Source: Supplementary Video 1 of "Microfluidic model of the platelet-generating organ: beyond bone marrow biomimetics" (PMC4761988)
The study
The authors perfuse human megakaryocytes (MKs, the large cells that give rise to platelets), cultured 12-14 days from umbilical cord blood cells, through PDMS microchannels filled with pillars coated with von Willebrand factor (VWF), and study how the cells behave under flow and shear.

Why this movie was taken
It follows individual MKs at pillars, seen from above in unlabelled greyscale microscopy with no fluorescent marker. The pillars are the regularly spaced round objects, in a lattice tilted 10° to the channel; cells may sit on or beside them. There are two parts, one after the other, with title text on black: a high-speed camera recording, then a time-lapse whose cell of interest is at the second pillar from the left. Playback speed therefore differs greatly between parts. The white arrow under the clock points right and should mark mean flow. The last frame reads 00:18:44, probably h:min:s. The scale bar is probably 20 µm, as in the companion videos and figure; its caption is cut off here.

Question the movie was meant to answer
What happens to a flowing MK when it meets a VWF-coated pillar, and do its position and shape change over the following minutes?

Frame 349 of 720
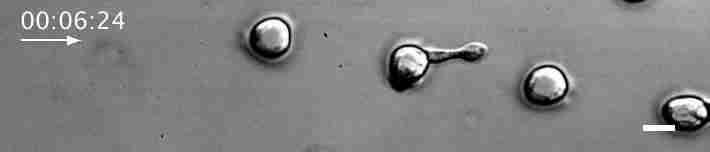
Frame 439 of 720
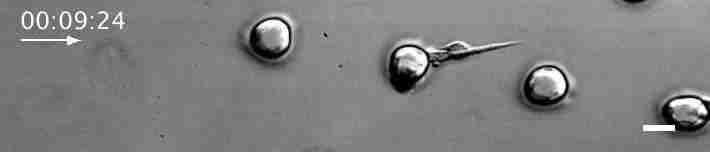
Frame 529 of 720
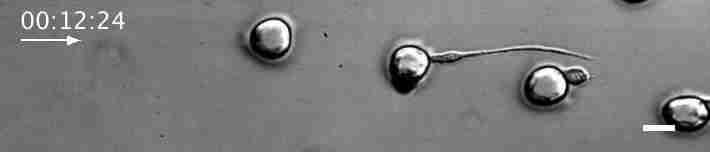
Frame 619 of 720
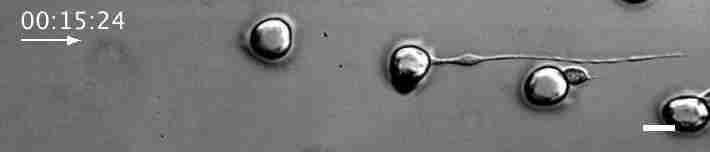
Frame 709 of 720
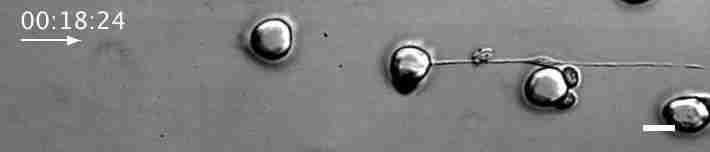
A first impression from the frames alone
The stretched megakaryocyte becomes an adhesive track on which other cells land and slide. Seen: cells sit on the shaft at 00:03:40, three at once at 00:05:04, and others at 00:05:44, 00:07:44-00:09:24, 00:11:52, 00:13:56 and 00:14:36, with a clump creeping along it at the end. They move at tens of µm/min or less, whereas the freely flowing cell in the high-speed recording moved at about 20 mm/s, and the thread survives. Established: fast GPIb-VWF bonds allow translocation of platelets and megakaryocytes on VWF. Inference: the thread may carry bound or secreted VWF or fibrinogen, so one captured cell enlarges the capture area of its pillar. The background describes capture by pillars, not by captured cells.

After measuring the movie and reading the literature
Passing cells linger near the thread's base
Some passing cells do slow down and creep along the base of a stretched megakaryocyte, but 9 of 13 arrivals were first seen on the pillar and none was seen to stay after landing on the far thread, so the images do not show that the thread is a track that catches cells.

The first reader proposed that the stretched megakaryocyte at pillar 2 becomes an adhesive track that enlarges the pillar's capture area. The tests that would show this, receptor block, ligand staining and inert fibres, cannot be run on these movies, so the cause is untested.

What is seen: 13 arrival events occur at pillar 2 or its shaft, and several visitors stay from 24 s to about 2 min. Others leave within one or two frames. Seven fitted tracks move at 8-81 µm/min, against about 20 mm/s for one free cell. One visitor clearly passes the thread's own swelling, so it is not just carried by stretching. On bare pillars in the same field, 21 of 22 visits (pillar 1) and 10 of 10 (pillar 3 before its capture) lasted 8 s or less.

What is not supported: 9 of 13 arrivals are first seen on the pillar, 4 of 13 beside the proximal shaft, where direct landing cannot be excluded, and 0 of 13 on the distal thread. Four cells crossing the distal thread were gone at the next frame. Six late releases cluster 39-49 µm behind the pillar while the thread grows about fourfold; three other visitors left sooner. In the continued recording, a pillar with captured cells but no visible thread also gave slow departures, about 14 of 21 events of 16 s or more, though with a shorter typical reach of 22 µm. In Video 2, the only independent close-up, no rider was seen on the anchored shaft.

My own first reading also needed narrowing. Pillar 3, once occupied, still let 6 of 7 visitors go at once, so occupancy alone does not hold cells; contact with the resident cell or an own tether may be needed. I put about 50% on pillar capture followed by brief contact or tethering, 27% on weak adhesion to the proximal shaft, and 10% on the full track claim.

The paper reports several MKs per pillar and shows extra cells at thread bases (Figs 1, 3), without analysing later arrivals. Fig S2 shows clogged cells not binding fibrinogen unless stimulated, and PMC3667798 found no platelet translocation on fibrinogen at 1800 s-1; both weigh against a fibrinogen track. What is left as new is small: longer stays of some cells at the base of one thread in one recording.

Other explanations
1. Weak adhesion between visitor and the proximal shaft itself, no bound ligand needed: about 27%. For: long contact over 20-30 µm without a tail; 4 of 13 arrivals may have landed directly beside the shaft; reach is longer than at the threadless pillar; occupied pillar 3, where visitors came on the side away from the resident cell, held only 1 of 7. Against: slow departures also occur with no thread (x440).
2. First reader's full claim, a VWF- or fibrinogen-bearing track that enlarges capture area: about 10%. For: longer stays than on bare pillars. Against: 0 of 13 arrivals on the distal thread and 4 of 4 crossings not retained; release does not follow thread length; pillar translocation in the paper is three diameters in 1.8 s, over 1 mm/min, far faster than 8-81 µm/min, though local shear differs. Ligand untested.
3. Hydrodynamic trapping in the wake: about 10%. For: release in a limited zone; an attached cell alters the wake. Against: bare pillars rarely hold cells over 8 s (21 of 22 and 10 of 10).
4. Overlap in projection or time sampling: about 3% for long stays; likely for single-frame items (615, 669).
5. Passive transport by the stretching thread: rejected as sole cause, visitors pass the swelling.

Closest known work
PMC4761988 (source, opened): capture, translocation and several cells per pillar in the same device. New here: only the frame-by-frame residence and release of later arrivals.
PMC3667798 (opened in passages; nearest outside paper): reversible translocation of mouse platelets and proplatelets on a flat VWF coating at 1800 s-1, none on fibrinogen or fibronectin at that shear. Same kind of reversible contact; it does not treat cells on an anchored megakaryocyte.
PMC4928115 and PMC8230032 (abstracts only): load-bearing membrane tethers of neutrophils, the tether rival in another cell type.
Searches 29, 30, 35-37 (titles and abstracts only) showed no paper on cells moving along an anchored megakaryocyte; this does not prove absence.

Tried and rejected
Failed measurements: the swelling tracker locked on pillar 3. The second event detector is not used: its Video 2 output follows moving beads, and its distal-thread test returned nothing useful although cells there are visible at 615, 669 and 689. The automatic list for pillar 2 merges visitors with thread growth and the Video 3 x45 list is contaminated, so these stays and landings are read by eye.
Rejected: Video 3 as a replicate (same cell); a time trend as cause (pillar 1 stays bare with short visits throughout); my earlier general claim that occupied pillars hold visitors (pillar 3, 6 of 7 not held). Not excluded: a stickier pillar 2, with only 2 visits before capture.

